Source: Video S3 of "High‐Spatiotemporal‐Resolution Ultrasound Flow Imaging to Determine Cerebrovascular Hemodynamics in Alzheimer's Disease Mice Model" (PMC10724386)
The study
The authors develop a contrast-free 40-MHz ultrafast ultrasound method that maps blood flow speed and direction in the brains of living, anaesthetised mice through a cranial window, and apply it to young wild-type (4 months), aged wild-type (11 months) and Alzheimer's model mice (3xTg, 11 months).

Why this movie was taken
It is the 3xTg (11 months) example, to be compared with matching movies of wild-type mice. Single panel: one imaging plane at bregma −2.3 mm, covering cortical and hippocampal regions. Grey is the B-mode ultrasound image. Coloured dots are computed particles, not cells; they are seeded at random in the detected vessel regions and moved by the measured flow. Hue gives flow direction and saturation gives speed (colour wheel, 15 mm/s); dot size also scales with speed. Data were acquired at 500 Hz and interpolated twofold in time; the paper gives an acquisition time of 0.4 s. No clock is printed. Scale bar 0.5 mm.

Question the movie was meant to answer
How fast and in which directions does blood flow in the vessels of this brain, and how does flow vary over time and between regions?

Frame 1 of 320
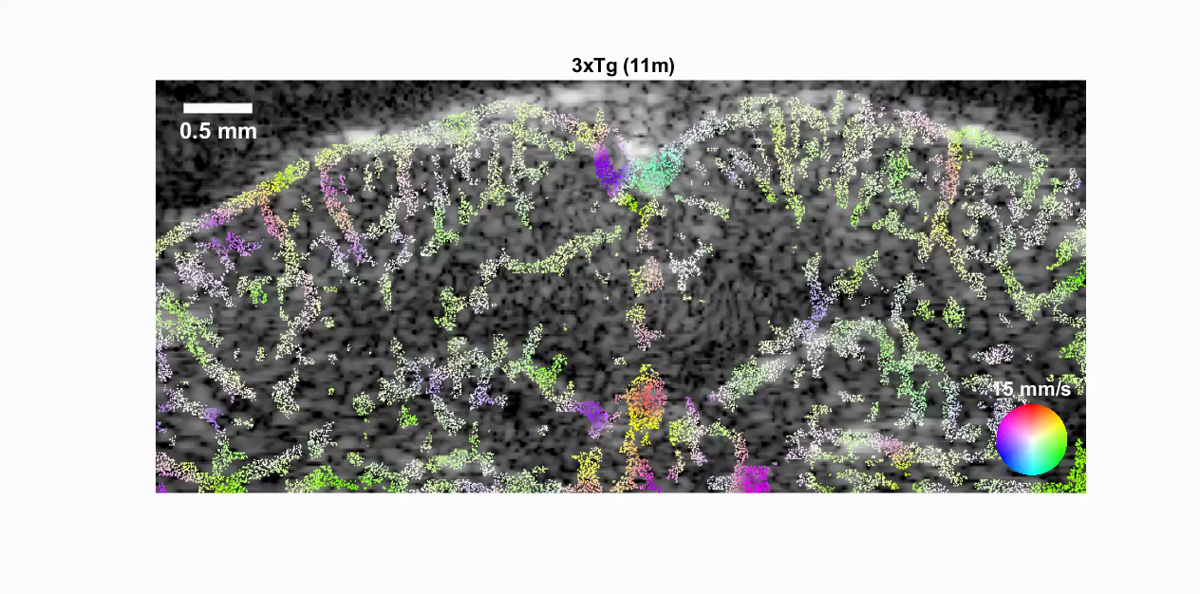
The movie follows blood moving through a coronal slice of a living 3xTg mouse brain, where red cells scatter the ultrasound and so report flow without contrast agent. Pial vessels run over the cortex, penetrating arterioles carry blood inward and ascending venules return it, while deeper vessels serve the hippocampus and the tissue beneath it. The heart drives this network in pulses, which elastic arteries and downstream resistance normally damp before blood reaches the capillaries, too fine to be resolved here. At typical anaesthetised heart rates, 0.4 s should span a few beats, so the recording can test how strongly each vessel pulses. In this model, amyloid and tau pathology might alter vessel stiffness or resistance, but one animal cannot show that.

Flow is already uneven. Most cortical and hippocampal branches carry slow blood, shown by weakly saturated particles, whereas the midline vessels and some basal trunks run faster. If the wheel maps directly onto image direction, several lateral cortical vessels flow toward the surface and are probably venules, and the deep midline vessel also flows upward. On either side of the dorsal midline, near the expected sagittal sinus, blood heads in different directions. A single frame cannot place this moment in the cardiac cycle, and particle density does not measure blood cell number.

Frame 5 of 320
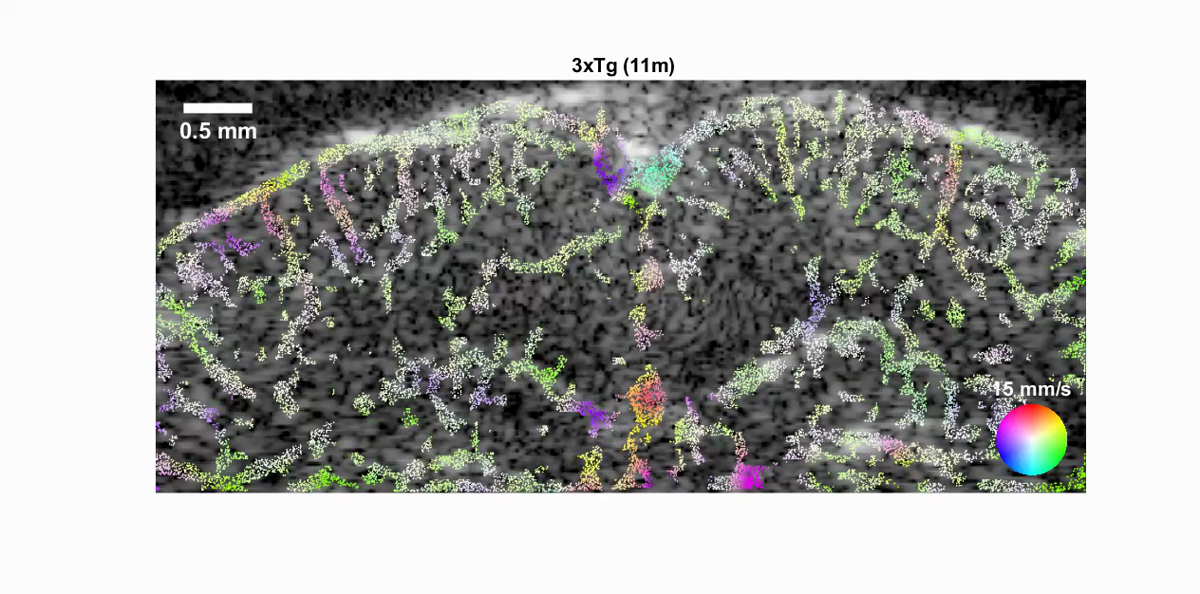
Blood holds the same routes and directions through this interval, with no visible reversal or cardiac surge. If the 320 frames span the 0.4 s acquisition, each is 1.25 ms and only 5 ms has passed, a few percent of a typical anaesthetised mouse heartbeat. Midline and basal trunks remain faster than most cortical and hippocampal branches, while blood advances at most about 75 µm at the wheel's limit.

Particles thin by roughly a tenth in every region, fast or slow, because seeded particles are carried along and lost. Neither slower flow nor vessel narrowing is needed to explain this; smooth muscle changes calibre over far longer times.

The earlier arteriole and venule assignments need more caution. Several near-vertical cortical vessels carry particles partly sideways, across the vessel's own axis. The particles do travel the way their hue says, so the doubt lies in the estimated sideways flow. The forked lateral cortical vessel resembles a venule collecting two branches, but an arteriole dividing would look the same.

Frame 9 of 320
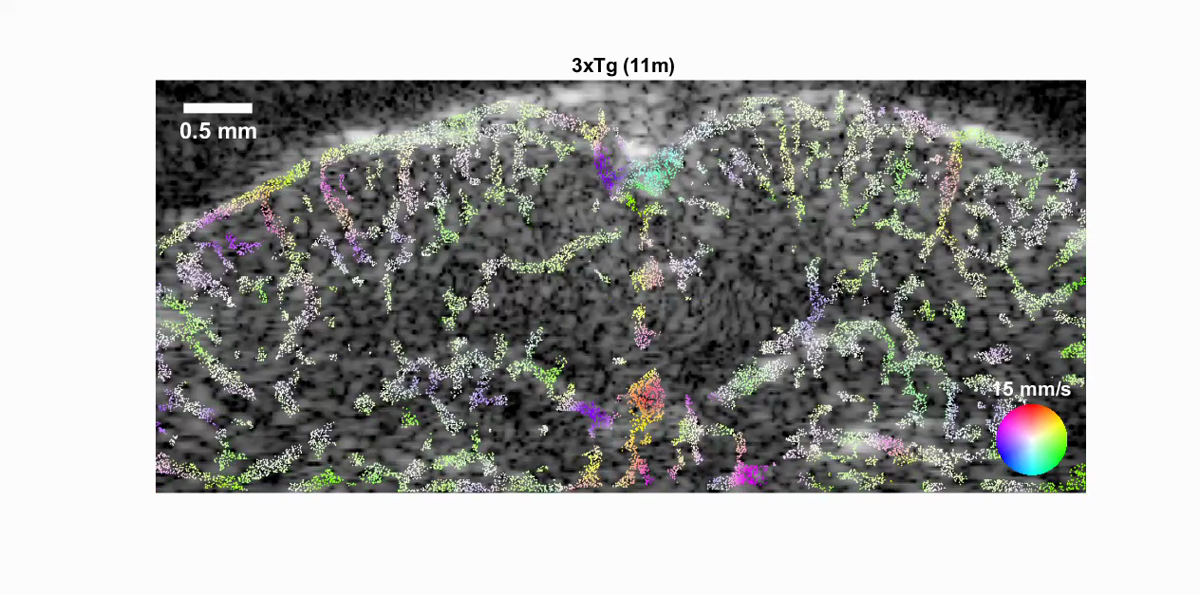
Blood flow stays essentially steady along vessels: another 5 ms passes without a reversal or a heartbeat-like surge. At a typical anaesthetised heart rate, the roughly 10 ms since the start is still under a tenth of a beat, so this stability cannot show whether the arteries pulse weakly. The one small change is shared: in both hemispheres a weak sideways component, directed toward the arched vessel's side, begins to fade.

The arched deep vessel near the hippocampus gives a useful check on direction. Its hue turns from roughly lateral flow over the crest to downward and lateral flow along the descending limb, so blood appears to follow the bend. Estimated flow is therefore credible here, and my doubt about sideways flow applies mainly to the near-vertical cortical vessels. The arch could be a hippocampal artery or a draining vein, since direction alone does not separate them.

Particle groups keep thinning in all regions, as expected from carriage and loss rather than changing vessel calibre.

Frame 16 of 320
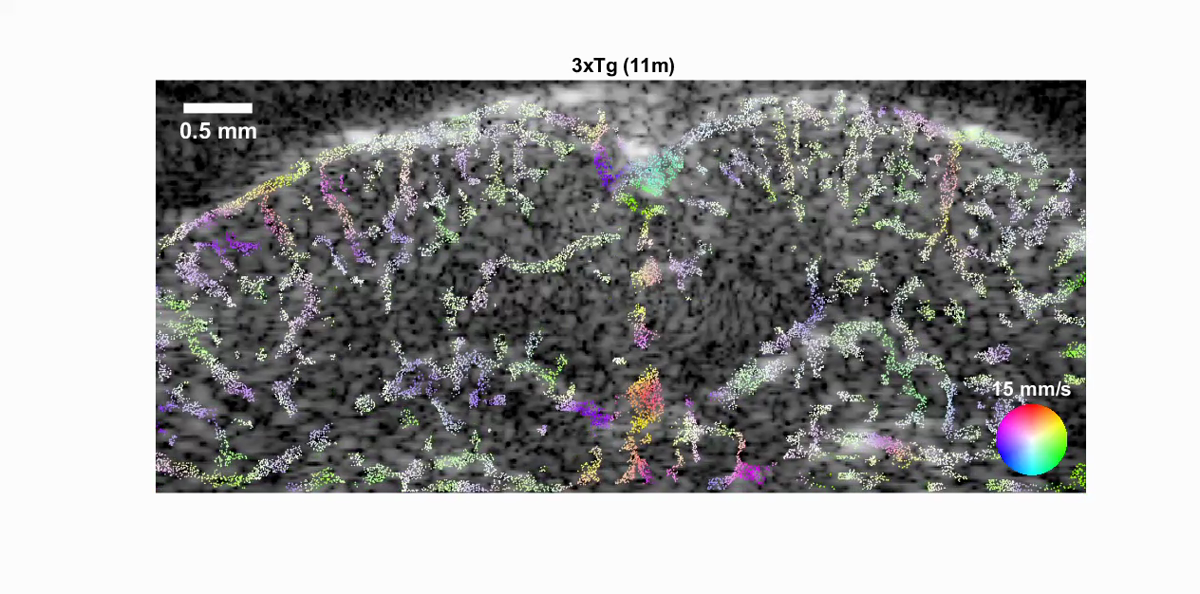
Blood keeps its main routes, but over this interval of roughly 9 ms the measured flow drifts the same way in many vessels. Pial, cortical and hippocampal branches in both hemispheres lose most of their remaining component toward the arched vessel's side, and several slow ones tip weakly the other way. The deep midline vessel still carries blood quickly toward the surface.

A heartbeat should speed or slow blood along each vessel's own axis, so a similar sideways shift on both sides of the brain and in differently oriented vessels does not look like a pulse. Brain movement cannot simply add it either: the tissue behind the vessels shifts by less than a micrometre, under 0.1 mm/s, while the flow estimates change by about 1 mm/s. A shared error in the sideways velocity estimate is more likely. Such an offset matters most in slow vessels and could explain the sideways hues in near-vertical cortical ones. Vertical flow in the midline trunk and the penetrating vessels is a safer guide.

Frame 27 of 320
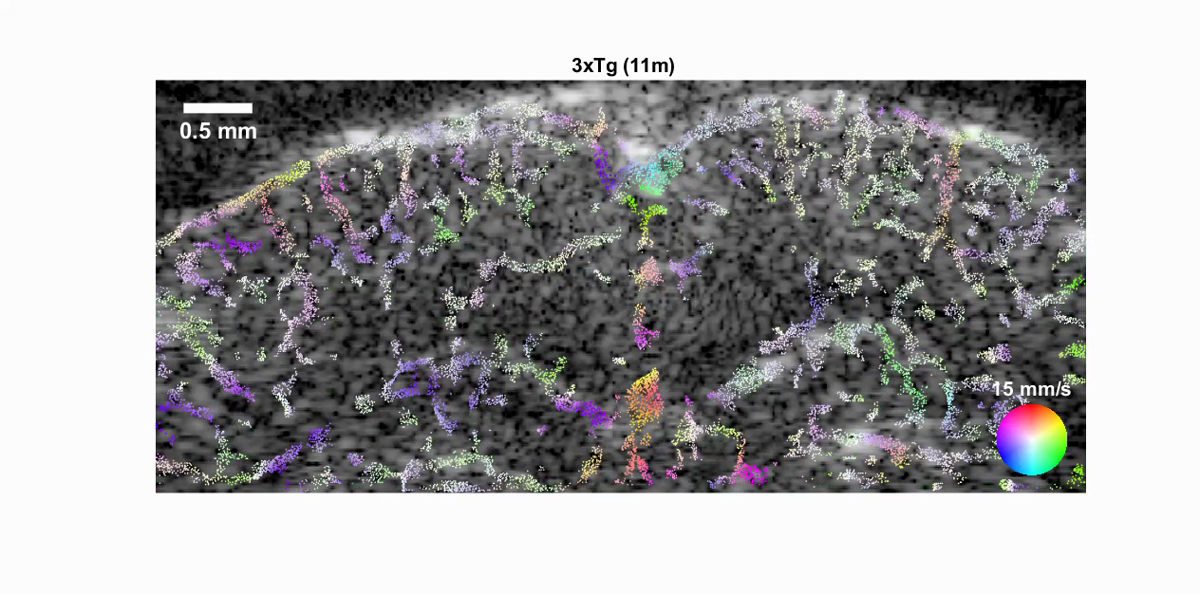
Blood now speeds up along the vessels' own axes, the first change that looks like a pressure pulse. Over roughly 14 ms, ascending flow in the cortex and midline quickens by about a fifth and descending flow by about a third. Opposite directions strengthening together cannot come from one shared velocity offset, and both arteries and veins can pulse under anaesthesia (PMC9191662).

The most conspicuous change, however, is sideways. In the lateral basal vessel, blood that had drifted weakly toward the midline now runs away from it, and the hippocampal cluster above gains the same lateral component. This is a change of direction, not an acceleration along an established route, so it is weaker evidence for systole than the modest vertical rise. In the opposite hemisphere, the arched vessel's descending limb gains downward and lateral flow, as a pulse along its axis would produce.

Many slow cortical branches show little because their flow is close to the limit of measurement.

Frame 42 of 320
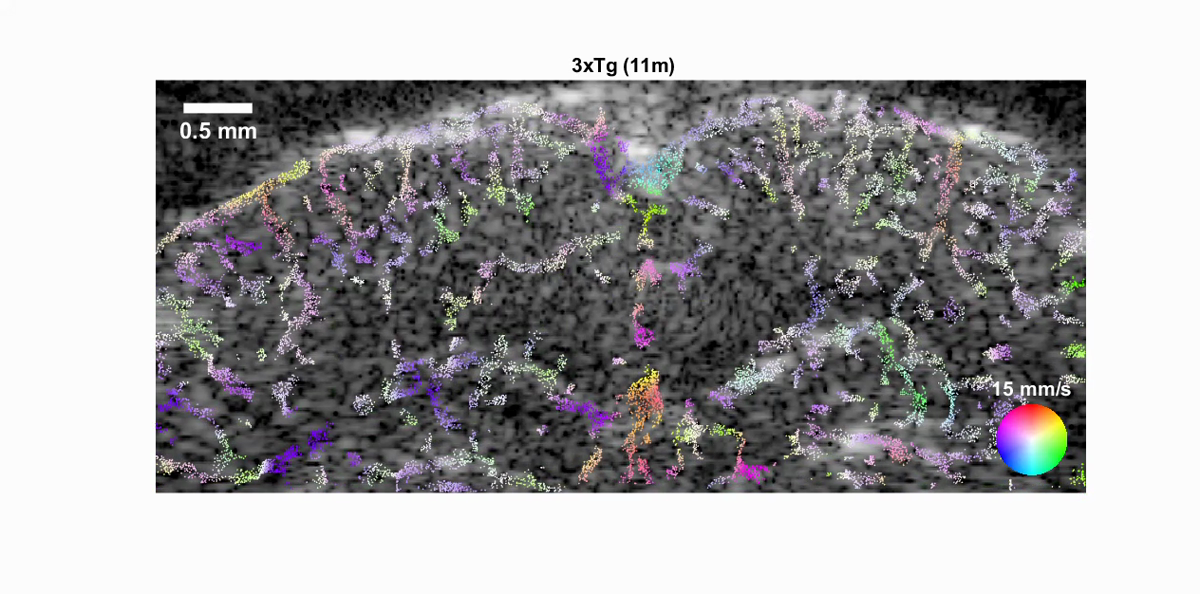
The probable pulse keeps building: ascending blood in the cortex and midline quickens by a further tenth or so over about 19 ms, while descending flow holds its raised speed. The rise has now lasted over 30 ms. No fall yet marks its peak. The lower midline vessel and the larger lateral cortical vessels take part, so the pulse is not confined to the deep branches.

The strongest visible change is again lateral. Blood in the lateral basal vessel runs ever faster away from the midline, and the lateral and lower limbs of the hippocampal cluster keep a strong lateral component while a medial branch fades. Neighbouring vessels could respond differently, but several midline vessels gain a component in the same image direction, including one running nearly vertically, where much of the new component lies across its axis. Error in the sideways estimate therefore probably contributes.

In the opposite hemisphere, the arched vessel's descending limb strengthens only slightly. Most small cortical branches remain slow.

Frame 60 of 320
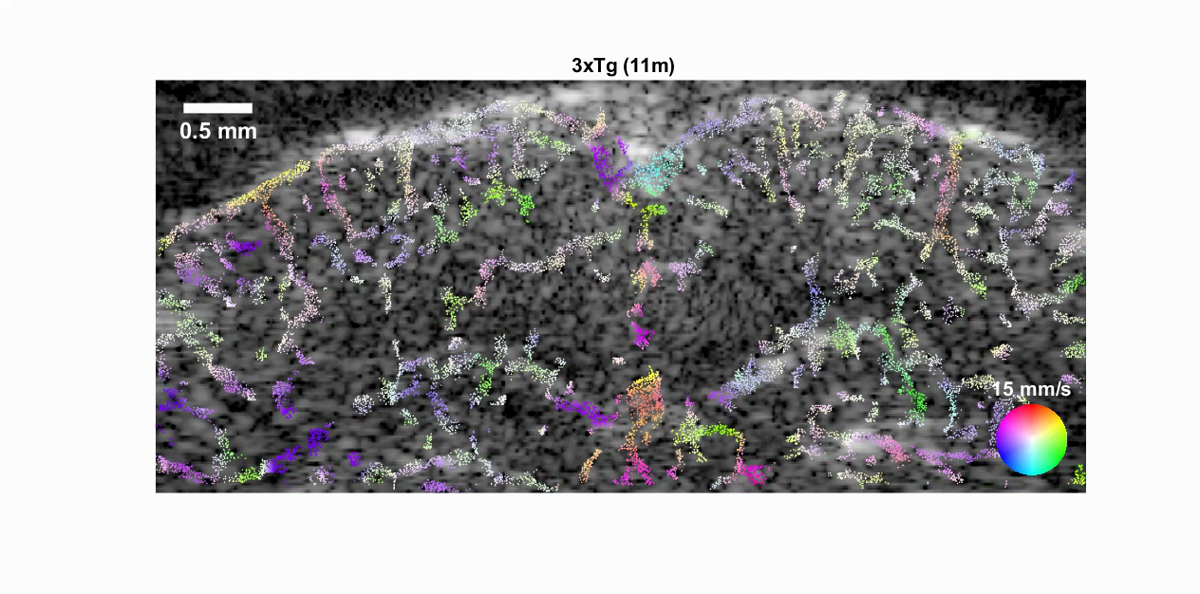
Flow along the vessels' axes now reaches its crest: over about 22 ms ascending blood levels off and descending blood gains a little more, roughly 50 ms after the rise began. Ascending cortical and midline flow is then over 40% faster than at the low point near frame 16.

Sideways changes no longer agree with one another. In the hippocampal cluster, the lateral and lower limbs slow to weakly saturated flow. The lateral basal vessel still carries blood quickly away from the midline, while a short vessel just above it and the lowest vessel at the lateral edge gain the same component. In the opposite hemisphere, lateral flow strengthens at the arched vessel's crest and in the basal arch beside the midline.

The short vessel is a warning: its shape is steep, yet most of its new velocity points across it. Blood cannot cross a vessel wall, so either it runs partly out of the plane or the sideways estimate is wrong. These deep lateral surges should not be timed as systole without support from flow along an axis.

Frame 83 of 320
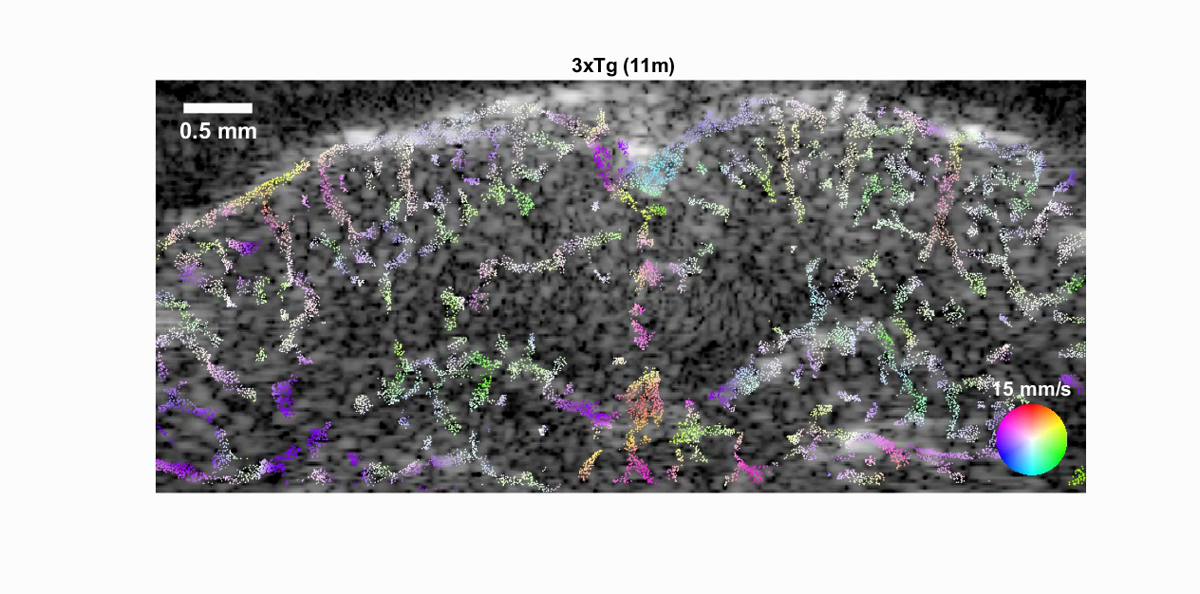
The pulse is subsiding: ascending flow slows by about a tenth over this roughly 29 ms, and descending flow begins to ease. In the arched vessel's descending limb, blood loses much of its lateral component and a little of its downward speed, and lateral flow at the crest fades. Rise and crest together lasted some 50 to 60 ms, long for systole alone, so the timing does not identify the source.

Sideways, the regions disagree. The hippocampal cluster passes from weak lateral to weak medial flow. True backflow is unlikely there; mixed vessels or error in a slow sideways estimate are likelier. The lateral basal vessel stays fast away from the midline, and the lowest vessel at the lateral edge gains the same component, although the vertical pulse is already falling. That mismatch weakens any reading of the lateral flow as a delayed beat.

The basal arch beside the midline loses flow toward its own hemisphere, as the arched vessel does. Most small cortical branches remain slow.

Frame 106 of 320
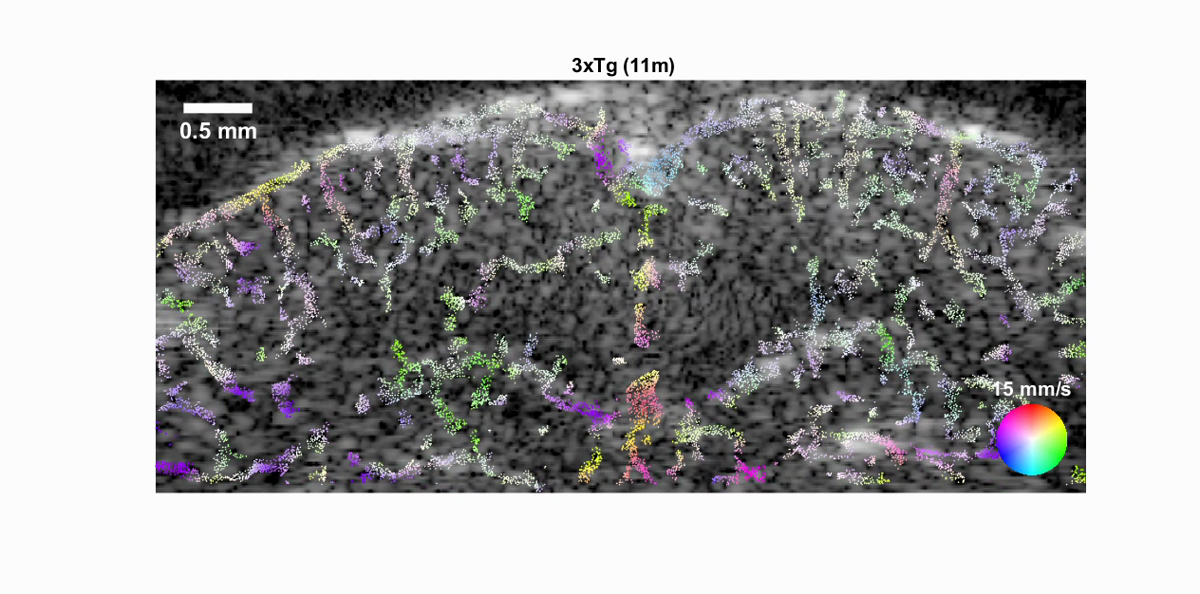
Blood along the penetrating and midline vessels keeps slowing: over this roughly 29 ms ascending flow falls by a further eighth and descending flow by about a fifth, so most of the earlier rise is gone. This general ebb is the clearest sign that a pulse has passed.

The lateral basal vessel also loses its outward flow, mainly in the first half of the interval, after some 80 ms of raised speed. The loss is confined to its upper end, however; the lower end keeps much the same outward flow. One continuous vessel should not change at only one end, so this may be two vessels or an unreliable sideways estimate.

Meanwhile the hippocampal cluster strengthens in medial, slightly downward flow along several connected limbs, and the upper midline vessel tilts toward the opposite hemisphere. These sideways swings do not follow the vertical ebb. Tissue movement is too small to add them, so regional estimation error or genuine local flow differences remain.

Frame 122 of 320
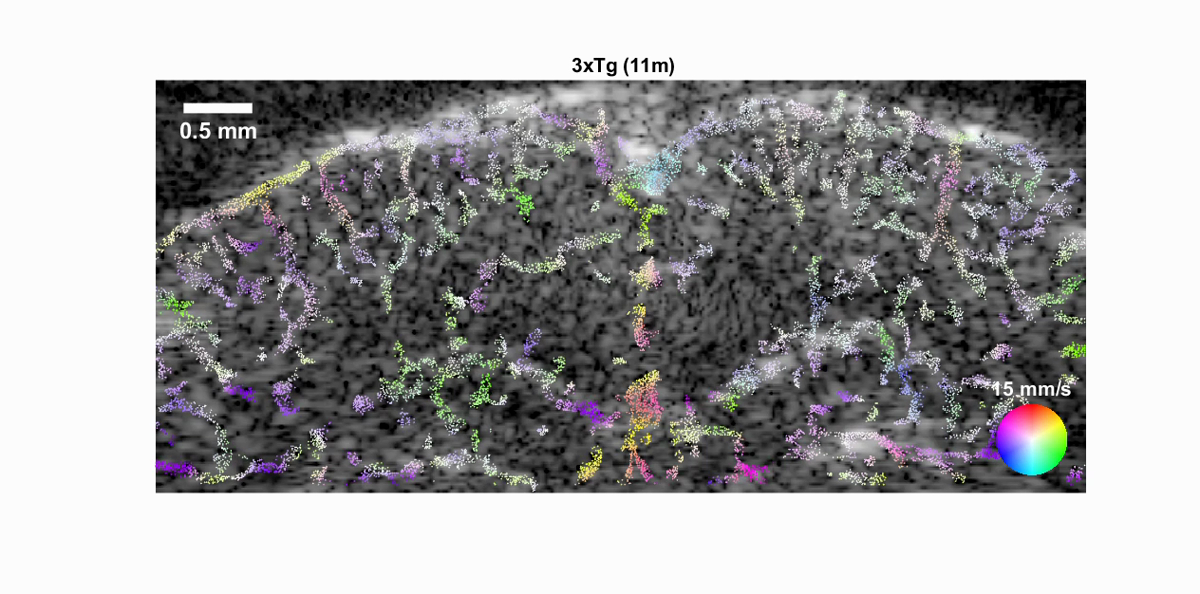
Blood moving along the penetrating and midline vessels has settled at a low, nearly steady speed: over this roughly 20 ms neither ascending nor descending flow changes by more than a few percent. The tissue starts to move instead, the dorsal cortex beginning a slow inward shift of a micrometre or two relative to the deeper brain, possibly the start of a breath.

The hippocampal cluster's medial, downward flow peaks early in the interval and then weakens, most clearly in its upper and outer limbs, while a short inner limb stays comparatively fast. The cluster was strongest laterally near frame 40 and medially near frame 110, some 85 ms apart, but one swing does not establish a rhythm. Arterial pulsation normally varies speed without reversing flow, so the swing is hard to read as a heartbeat.

Beside the dorsal midline, the steep vessel loses nearly all its sideways flow. The lateral basal vessel shows no second surge.

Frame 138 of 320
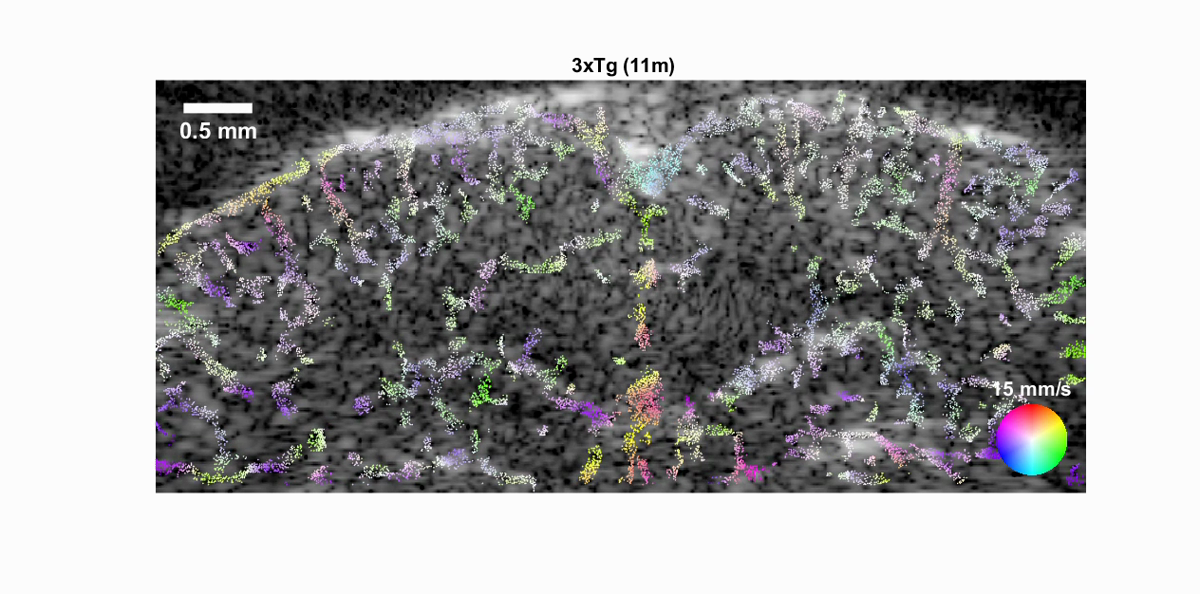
Flow along the vessels' axes stays at its low level for another 20 ms, with no sign of a new pulse, while the dorsal cortex continues its slow inward shift. The deep midline vessel still carries blood steadily toward the surface, about a fifth slower than at the earlier crest.

The hippocampal cluster swings back toward lateral flow: its upper and outer limbs lose most of their medial component, while the short inner limb keeps its medial, downward flow. A similar lateral drift appeared near frames 16 to 27, about 140 to 150 ms ago, an interval a mouse heartbeat could have. The vertical flow does not repeat with it, so the match is weak.

The lateral basal vessel is now inconsistent along its length: the lower end still carries blood away from the midline, while the upper end turns medial. Opposite flows at two ends of one vessel would need a branch that is not visible, so an error in the sideways estimate is likelier than a real change of route.

